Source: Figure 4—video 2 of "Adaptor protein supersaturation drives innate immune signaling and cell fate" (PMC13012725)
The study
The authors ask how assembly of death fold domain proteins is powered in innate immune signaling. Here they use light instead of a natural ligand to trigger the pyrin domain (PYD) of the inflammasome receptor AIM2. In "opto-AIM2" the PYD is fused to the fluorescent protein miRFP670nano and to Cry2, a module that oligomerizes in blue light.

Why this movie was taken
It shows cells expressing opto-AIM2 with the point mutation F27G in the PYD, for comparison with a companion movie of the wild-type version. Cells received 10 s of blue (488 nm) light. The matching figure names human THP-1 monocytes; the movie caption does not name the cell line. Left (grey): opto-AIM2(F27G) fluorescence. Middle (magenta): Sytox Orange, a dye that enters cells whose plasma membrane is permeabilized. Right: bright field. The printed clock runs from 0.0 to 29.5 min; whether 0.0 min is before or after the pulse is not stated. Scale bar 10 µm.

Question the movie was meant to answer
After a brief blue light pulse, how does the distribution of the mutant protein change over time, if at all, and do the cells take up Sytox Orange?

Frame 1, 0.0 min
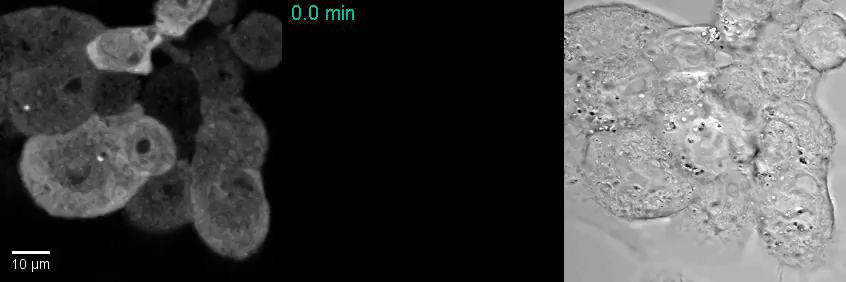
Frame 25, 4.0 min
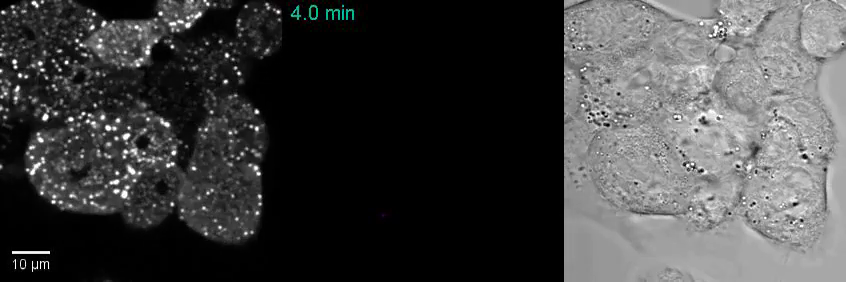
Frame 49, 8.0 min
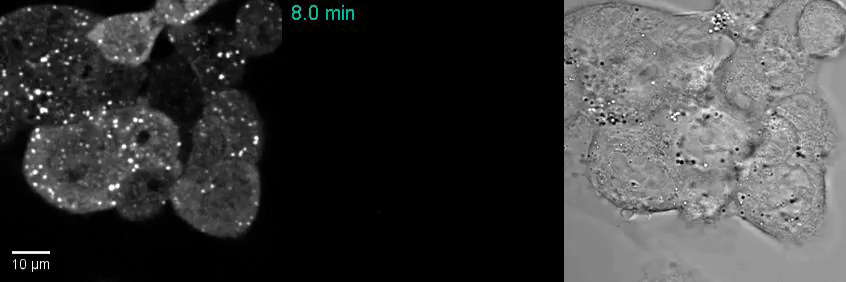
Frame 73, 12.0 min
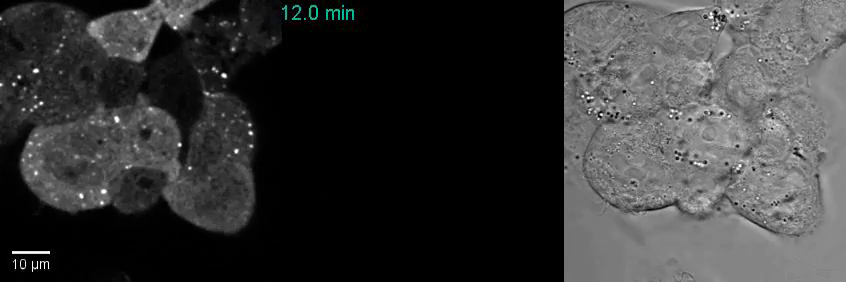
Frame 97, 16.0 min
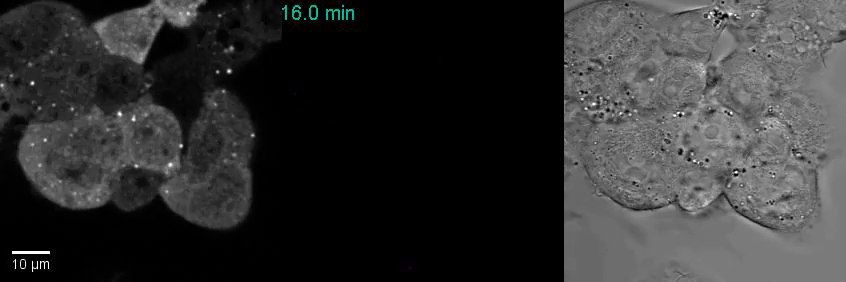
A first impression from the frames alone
Cells that cluster late tend to clear early, so onset and lifetime may share a per-cell cause. Seen: at 0.5 min the dim upper left and dim upper right cells already hold many puncta, while the bright upper and lowest right cells are still nearly smooth. By 8-12 min the order reverses: the late starters are almost uniform and the early starters keep puncta. Expression does not explain it, since the brightest cell is slow and short-lived. Established: Cry2 clustering depends on concentration and on the activated fraction. Inference: activated fraction (local light dose, flavin loading) or cell-specific disassembly and crowding could set both lag and lifetime. The large bright lower cell (early and intermediate) and the upper cell of the right pair (slower, but keeps an edge row) show the relation is imperfect. There are only a few cells.

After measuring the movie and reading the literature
Late-clustering cells clear early only by some measures
After one flash of light, cells in one field start clustering a mutant immune protein at different speeds; 4 of the 5 slowest also lose their spots early when spots are counted, but only 3 of 5 when the total clustered signal is measured, so a link between starting late and clearing early is not established.

The mutant AIM2 pyrin domain was clustered by one 10 s blue pulse. The first reader saw that cells which clustered late seemed to clear early, and proposed one per-cell cause for both.

The tests that would settle this cannot be run: per-cell light dose, z-stacks, many cells, and Cry2 without the pyrin domain. The file holds 60 images, each repeated three times, so onset rests mainly on one time point in 11 regions of one field.

The staggered start is seen. At 0.5 min the lowest right, bright upper and small bottom cells had 17, 26 and 32% of their own peak punctate fraction, against 73-81% in the upper left and large lower cells. Starting brightness does not order onset (rho -0.03). The named late cells were half-cleared at 6 min; the upper left and upper right cells took 10-18 min.

Whether this is a rule depends on the measure. By spot number, 4 of 5 late cells clear early against 1 of 6 others, and 41 cell pairs agree while 7 disagree (rho 0.79). By total clustered signal without a threshold it is 3 of 5 against 2 of 6, and 28 pairs against 23 (rho 0.18). Three other threshold-free measures give 0.08, -0.06 and -0.16. The large bright cell starts early and clears first. The upper right cell keeps its signal longest, yet its spot number halves at 6 min, and its region vacuolates.

I first suspected that faint spots simply become visible late and vanish early. A simulation shows that this can create the pattern, but measured spot contrast predicted neither onset nor clearing significantly, and the count link persisted with contrast held fixed (partial 0.74). I therefore do not call it an artefact.

In the only testable other movie, opto-APAF1 with ten cells, there is no such link, though light dose and cell line differ. Wild-type and NLRC4 clusters do not clear.

I judge a measure-dependent trend in a small sample most likely (about 50%), a shared per-cell cause possible (25%), visibility less likely (20%). The mechanism is untested; a smooth light gradient is unlikely because late cells adjoin early ones, but the pulse was a scanned user region.

The paper plots population CV and prints this field at 0 and 9 min without a per-cell analysis in the passages read. The nearest opened paper, on CRY2clust (PMC5482817), already reports weak dependence on concentration. Only the possible pairing of lag and clearing would be new.

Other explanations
1. A shared per-cell cause (activated Cry2 fraction, local dose, crowding) sets lag and the lifetime of cluster number. About 25%. For: count results above; B, G and I are late, low-peak and quick; early fraction vs peak punctate fraction rho 0.71; the pulse was a scanned user region. Against: early/peak link absent with high-pass RMS (onset half-time vs peak -0.02); late cells sit beside early ones, so no smooth light gradient; not seen in opto-APAF1. Cause wholly untested.

2. Visibility threshold: weak spots cross a fixed contrast later and fall below it sooner. About 20%. For: simulation with identical kinetics gives count rho 0.92. Against: measured spot contrast predicts neither count onset (0.44, p 0.18) nor count clearing (0.41, p 0.21), and the count link remains with it held fixed (partial 0.74).

3. Optics or cell state: haze in bright thick cells, cell flattening; the region of long-lived E vacuolates from about 12-16 min. About 5% as sole cause. Base intensity vs half-clearing rho about -0.5, p 0.08-0.12, CV -0.67, p 0.03, so brighter cells may clear sooner. Saturated pixels at most 0.4%.

4. Laser scan delay: at most 10 s, and late cells are at both top and bottom; unlikely.

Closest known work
PMC5482817 (opened, passages read) is the nearest: same CRY2clust module; assembly and disassembly half-times for about 30 cells per tool; clustering correlates with concentration but less for CRY2clust, which fits onset not following expression here. Left as new: only the possible per-cell pairing of lag with clearing, unproven.
PMC13012725 (source, opened): population dispersal of F27G only.
Seen only as search abstracts, not opened: PMC12661439 (CRY2 oligomer state depends on concentration), PMC10328535 (Opto-ASC in zebrafish), PMC5601944 (CRY2 interaction interfaces).

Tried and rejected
My earlier verdict of a threshold artefact: withdrawn, because spot contrast did not account for the count link. Expression as cause of lag: no correlation. Region placement jittered 3 px: count rho 0.35-0.76, fraction rho 0.12-0.50. Dropping A2 and E: counts still 0.82, fraction 0.40, p 0.29. Saturation: too rare. Sytox-positive object from about 25 min lies near x164, y41, not at cell E, so E is not claimed to have died. The measures do detect formation and dispersal in the tracked regions. P values are uncorrected for many measures.

